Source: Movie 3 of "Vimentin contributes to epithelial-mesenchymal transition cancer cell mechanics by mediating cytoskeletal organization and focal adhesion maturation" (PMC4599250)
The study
The authors lower the intermediate filament protein vimentin in MDA-MB 231 human breast cancer cells, or add it to MCF7 cells that lack it, and examine cell migration, cytoskeleton, focal adhesions, stiffness and contractile force.

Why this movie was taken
It is one of a set comparing single-cell migration in a control line (shLuc) and two stable vimentin-knockdown clones made with different shRNA sequences. From the file order and the 12 tracked cells, this is clone shVim #4. Cells were seeded sparsely for 18 h, switched to 1% serum medium, and filmed with a 20X objective every 5 min for 3 h (37 frames). It is a single greyscale transmitted-light view with no fluorescent marker. The coloured dots and lines are tracking overlays: each colour trace follows one cell's path, and colours are reused. No clock or scale bar is visible in the frames.

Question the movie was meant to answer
How do cells with reduced vimentin move, and how do their shape and edges behave, over three hours?

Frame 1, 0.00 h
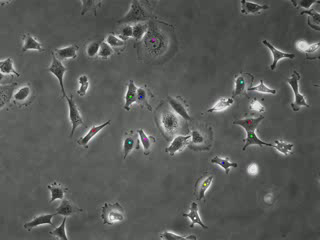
These are MDA-MB-231 cells, mesenchymal-type breast cancer cells that normally crawl singly. Actin polymerisation pushes out a thin lamellipodium, integrin-based focal adhesions grip the substrate, and myosin II pulls the body forward and frees the rear. Vimentin filaments normally form a cage around the nucleus and reach toward the periphery, where work in other cells links them to adhesion turnover, force transmission and lasting polarity. Here shRNA has lowered vimentin, so the movie asks how well the actin and adhesion machinery sustains directed crawling without its usual amount. The knockdown itself is not visible in unlabelled cells.

After 18 h most cells are attached and spread, but in very different shapes. Some are spindles; others have three or more arms with inward-curving edges between dark tips, as expected if contractile cortex is stretched between a few adhesion sites. Several carry a broad, thin lamella on one side with a dark, probably ruffling rim, suggesting front-rear polarity, while a few large cells are flattened around a granular centre. Bright, compact cells are thick and weakly spread: they could be entering division, retracting or dying. Many cells touch neighbours, so contact may also steer them. One frame cannot show speed or persistence, nor, without the control, which shapes reflect vimentin loss.

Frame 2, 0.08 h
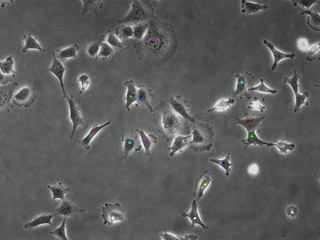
In these first five minutes the cells rework their edges much faster than they move their bodies, as expected when actin turns over in seconds to minutes but net crawling must wait for adhesions to release. The clearest case is the small star-shaped cell below the joined pair. It loses its blunt arm on one side, puts out two arms at that end with small ruffles between them, and draws the opposite end into a thin tail. This looks like a new front-rear axis forming, though it may not last.

The lower cell of the joined pair narrows one foot to a thread, probably a retraction fibre left as an adhesion yields, while its knobbly neighbour becomes smoother and longer. The two cells below extend toward each other until their tips nearly touch. Reduced vimentin therefore still permits rapid protrusion and retraction; persistence is untested. A loose rounded body has drifted too far to be crawling and is probably a detached cell or fragment.

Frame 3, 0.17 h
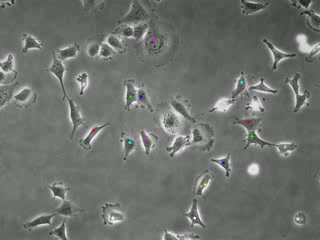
The cells are still trading one protrusion for another faster than their bodies travel. The clearest change is in the tracked spindle at the top of the right-hand cluster: it withdraws its broad, ruffling lamella on one side and gathers into a narrow body with a single pointed tip. Probably the lamella never built adhesions firm enough to resist retrograde actin flow and myosin pull.

The bright, compact cell beside it replaces short knobs all round with longer arms, so active protrusion makes death less likely. The upper cell of the joined pair pulls in one corner while extending the opposite one, whereas the nearby three-armed cell hardly changes, as if its adhesions balance its tension.

The near-contact noted earlier did not last: the upper cell's tail has swung aside. The star-shaped cell keeps its tail and two arms, so its axis has held for five minutes, though the edge between them is smoother. Near the edge, a cell that was a smooth, attached ball for two frames pinches at its waist into two similar lobes. That is what cytokinesis looks like, with a contractile ring cutting a rounded cell in two; a large bleb is less likely.

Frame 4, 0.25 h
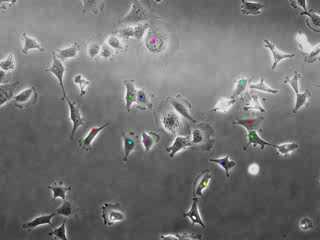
The cells keep testing new edges, and one now shows a protrusion that fits a lasting axis. The star-shaped cell pushes a rounded lobe out between its two arms, opposite the tail it has kept, as expected if actin assembly is concentrating at a new front. Its body has barely advanced, so adhesions probably still hold the rear.

The spindle that had withdrawn its lamella has lost its pointed tip and is spreading again around a blunt, diffuse end, so that retraction was a pause rather than a settled shape; uneven brightening here blurs the exact edge. In the lower-left group, the central cell pulls in its long thin process and becomes compact, probably by adhesion release and myosin contraction.

The two lower cells again appear to touch, now through the upper cell's side after its tail shortened. The pinched body near the edge is now longer, with dark knobs at its far end and along one side. Its waist is harder to see, partly through the brightening, but new knobs on a body that was smooth five minutes ago fit daughters relaxing their cortex after division.

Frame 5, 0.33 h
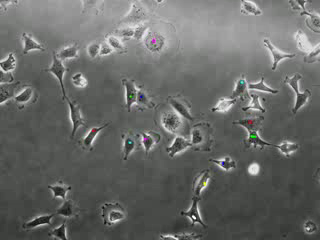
The cells keep switching between spreading and contraction, with almost no net travel. The star-shaped cell keeps its tail but pulls its long side arm in to a stub, and its new lobe becomes a short, knobbly end. Its axis is simplifying toward a spindle, probably as adhesions under that arm let go, though the body still has not moved off.

The small knobbly cell beside the thin process linking two long cells at the left withdraws its tail and becomes rounder and brighter, so contraction is beating adhesion; it could be preparing to divide, but a passing retraction fits equally well. In contrast, the large flat cell at the lower right of the central group raises dark ruffles along its upper margin, suggesting lamella folding back where adhesion is weak.

The tracked spindle in the right-hand cluster again shows a narrow tip, with several short feet at its other end. The blunt end reported at 0.25 h was therefore brief, or mostly a blurring effect.

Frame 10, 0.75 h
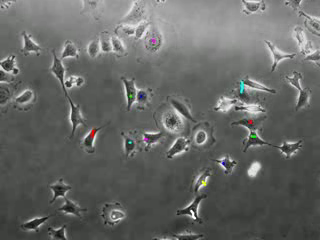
Some cells now convert protrusion into real travel, although most still only reshape. The tracked spindle in the right-hand cluster moves its body steadily away from its narrow end, between two neighbours, and flattens; the path lengthens mainly after 0.42 h. The tracked spindle at the left also creeps broad end first, trailing a thin tail, as expected when front adhesions hold while the rear yields. Reduced vimentin therefore does not abolish polarised crawling.

The star-shaped cell keeps its tail but repeatedly replaces the arms at its other end with almost no displacement. It has an axis, but probably no single protrusion there wins stable adhesion.

The large cell that was ruffling loses contact with its neighbour by about 0.50 h, and its centre becomes a compact, raised oval within a thin lamella. Contact release and redistributed tension could explain this.

The bright ball below the joined pair, single and nearly circular until 0.33 h, lengthens by about a quarter within five minutes and stays two-lobed. Its projected area also grows by about a quarter, so this is probably anaphase elongation and cleavage, not two loose cells turning. The body that pinched near the edge is respreading from its ends, which strengthens division there.

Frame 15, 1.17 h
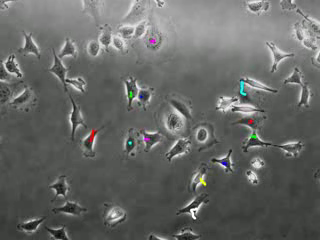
Division is now the best reading of two bright bodies. In the one below the joined pair, the smooth surface turns knobbly from about 0.83 h, beginning at the lower lobe, and by 1.17 h there are two small cells of similar size, dimmer and separate, each with short dark-tipped feet. Near the edge at the upper right, the pinched body has become two spread cells lying end to end by about 0.92 h. Daughters leaving mitosis would behave this way as cortical tension falls and integrins grip again; chromosomes were not resolved. Reduced vimentin evidently did not prevent separation or early reattachment here.

The star-shaped cell loses the axis I followed. It replaces several small knobs with three arms with inward-curving edges, and its former tail thickens to a dark-tipped arm. Probably three adhesion sites now pull against each other, so its body hardly moves.

The tracked spindle in the right-hand cluster turns sideways, so its earlier travel was not persistent, perhaps because neighbours constrain it. Most other tracked cells stay nearly in place.

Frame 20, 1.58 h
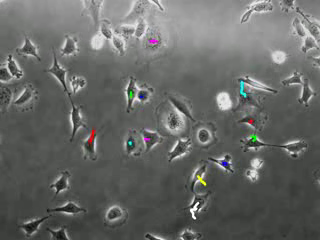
Several cells give up spreading and round up, the most abrupt change so far. The three-armed cell at the upper right keeps its arms through 1.42 h, is a bright spiky ball by 1.50 h and smooth by 1.58 h. This looks like mitotic rounding: in other cells, adhesions disassemble while RhoA-driven actomyosin and osmotic changes round and stiffen the cell [PMC3763371]. Detachment or death is not excluded. An oval cell in the upper-left group also brightens into a ball.

In the right-hand cluster, the bright compact cell rounds by 1.42 h, just as the slender neighbour touching it pulls in and leaves only a faint thread where it lay. The mass is two-lobed at first and stays larger than the other balls, so it probably holds both contracted cells. The tracked spindle's lamella, whose rim already showed beside that neighbour, is now exposed beneath the gap.

The likely daughters below the joined pair come together again, bright and knobbly; they remain two bodies, so this is weak adhesion after separation. The star-shaped cell draws in its upper arm and lengthens its left one, again with little travel, while the lowest tracked cell creeps up into contact with its neighbour's tip.

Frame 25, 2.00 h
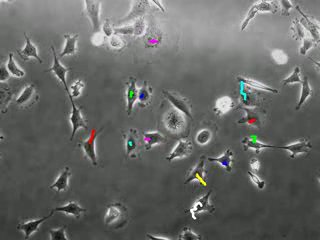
Cells that had rounded or drawn together now resolve in different ways, and adhesion strength probably helps decide which. Of the likely daughters below the joined pair, the lower stretches out from about 1.67 h and by 2.00 h is a slim spindle ending in a dark foot, while the upper stays bright and compact. They regain adhesion at different rates.

The joined pair itself comes apart: its neck had thinned to a thread, and by 1.75 h no link is visible. The lower cell stays strung to its neighbour on the other side by a long thin bridge, so tension may now run mainly along that axis.

The ball beside the right-hand cluster grows dark knobs along one side from 1.75 h, probably early re-adhesion, though blebbing fits too. The upper-right ball becomes slightly oval, as a dividing cell might, but without a furrow. Another cell in the upper-left group contracts to a compact, bright-rimmed body by 1.83 h.

The lowest tracked cell loses its neighbour's tip between 1.67 and 1.75 h; it lengthens at once, then puts out new feet, while the neighbour spreads into a triangle. The star-shaped cell keeps a thin tail opposite a broad two-footed end, still with almost no travel.

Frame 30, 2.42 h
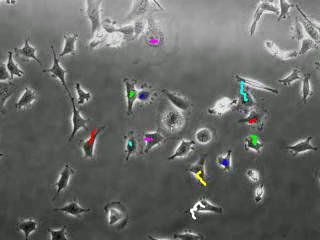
Long adhesive and intercellular links now fail, and the released cells recoil, as expected for cell bodies under actomyosin tension. The thin bridge between the lower cell of the former joined pair and its other neighbour is intact at 2.08 h and gone by 2.17 h. Both cells shorten, then the tracked one grows several short feet while its neighbour stretches back into a spindle. The star-shaped cell loses its tail by 2.25 h, becomes a spindle across its old axis, then bunches up, still with little travel.

Division becomes the best reading of the upper-right ball: it elongates by 2.08 h and bends into two connected lobes from 2.25 h. The ball in the upper-left group, round since 1.58 h, also elongates from 2.08 h and grows knobs at its end, so it is probably dividing too. In contrast, the mass beside the right-hand cluster does not split and extends arms at opposite ends, favouring re-adhesion over blebbing.

The likely daughters below the former pair alternately lengthen and contract, so the lower one's respreading was temporary. The raised oval cell loses its thin lamella and becomes round, perhaps entering mitosis.

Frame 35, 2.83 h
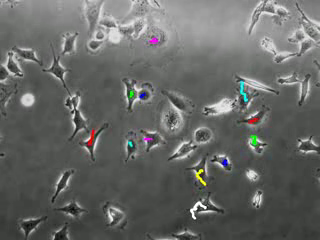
Adhesion loss and contact now drive the biggest changes, while most tracked cells gain almost no distance. At the left, a spread granular cell draws in its feet by 2.50 h and is a smooth, bright ball by 2.58 h. That speed fits mitotic rounding; staying in place argues against drifting free, but weak detachment remains possible.

The small knobbly cell beside the thin process linking two long cells elongates along it, gathers up against it at 2.67 h, then straddles it with dark feet by 2.83 h. It is probably gripping the process as a substrate, and the link survives.

The two-lobed cell at the upper right becomes two flattening, elongated cells still touching, which strengthens division. In the upper-left group, the ball that had elongated from 2.08 h is two smooth, adjacent ovals by 2.50 h, probably daughters that have separated and begun to spread. At the same time the neighbour that had contracted since 1.83 h becomes a smooth bright ball, perhaps entering mitosis itself. The round cell in the central group stays single, without a furrow, so mitosis there is unproven.

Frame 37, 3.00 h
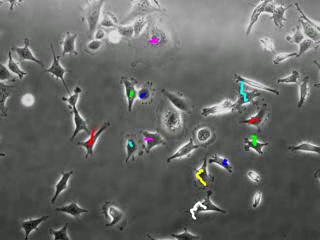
Spreading resumes in several cells that had contracted, again without much travel. The tracked cell just below the right-hand cluster goes from a bright, compact body to a darker star with arms tipped by small feet, as expected when new adhesions let myosin tension flatten it between anchor points. The small cell straddling the thin process also flattens and lengthens along it. In contrast, the many-armed cell at the far right loses its side arms by 2.92 h and becomes a spindle, probably because the adhesions at its ends outlast the rest.

The round cell in the central group regains a thin fringe around a smaller raised centre, so I now favour temporary contraction over mitosis. The ball at the left stays smooth, without a furrow. The upper of the likely daughters becomes a smoother oval but has not spread.

Over three hours, these cells reshape constantly, yet most paths remain short or bent, and none reaches farther than about one spread cell's length. Protrusion is therefore active while persistent crawling is rare. In the study's control movie the median path reaches more than twice as far, which fits a role for vimentin, though each movie is one field.

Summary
MDA-MB-231 cells crawl by extending actin-rich edges, gripping through integrin adhesions and pulling with myosin; the rear must then let go. Here the edge worked constantly while the body usually stayed put. From 0.08 h cells swapped arms, ruffles and tails within one or two frames. The star-shaped tracked cell repeatedly formed and lost a front-rear axis, with a tail at 0.25 h, three arms at 1.17 h and a spindle-like body at 3.00 h, almost in place. A few cells travelled: the left tracked spindle crept tail-last by 0.75 h, the tracked cell in the right-hand cluster moved and then turned by 1.17 h, and the lowest tracked cell followed a curved path. Four cells probably divided: one near the edge pinched at 0.17 h, one below the joined pair elongated at 0.42 h, and two that rounded by 1.58 h elongated from about 2.08 h and gave paired daughters. Other rounded cells did not divide: the mass beside the right-hand cluster re-extended. The joined pair parted by 1.75 h, and a thin intercellular bridge broke between 2.08 and 2.17 h, after which both cells shortened.

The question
The movie answers how these cells behave: they protrude and retract actively, switch among spindle, multi-armed and compact shapes, and rarely turn an edge into sustained travel. Comparing 0.00, 1.17, 2.00 and 3.00 h, most tracked paths stay short, and the longer ones bend. Polarised crawling remains possible, best seen at 0.75 h and in the longer paths at 3.00 h. In the control movie, taken in the same format, the median path reaches more than twice as far from its start, as does the longest; the other knockdown clone is much nearer to this one. That supports a link to reduced vimentin, but each movie is one field of about a dozen tracked cells, and absolute speeds need a scale. Poorly stabilised adhesions at the front, or a rear that does not release, could explain the poor travel, but neither is visible without an adhesion marker.

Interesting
First, rounding had several outcomes. The upper-right cell rounded by 1.50 h and gave two flattening cells by 2.83 h; I am fairly confident this and three similar cases were divisions. The left ball had not resolved by 3.00 h, and the raised oval cell regained a fringe. Smooth rounded cells appear in most frames of both knockdown movies but in hardly any of the control. In some other cell types vimentin joins the actin cortex in mitosis and affects its organisation [PMC6744490], so its loss might prolong rounding; weaker attachment or chance differences between fields are equally possible. Labelled histones and a death dye, in control and knockdown cells, would separate division, contraction and death.

Second, the bridge between the lower cell of the joined pair and its far neighbour was there from the start, was long by 2.00 h, and the cells shortened after it broke. It probably carried tension, but could be a retraction fibre, membrane tube or late division bridge. Laser cutting and midbody, actin and tubulin labelling would test this.

Third, a small cell straddled the process joining two long cells by 2.83 h, then elongated along it. It may use the process as a track; I am moderately sure of contact, less of guidance. Fibre-like micropatterns and cadherin or integrin blocking would test it.

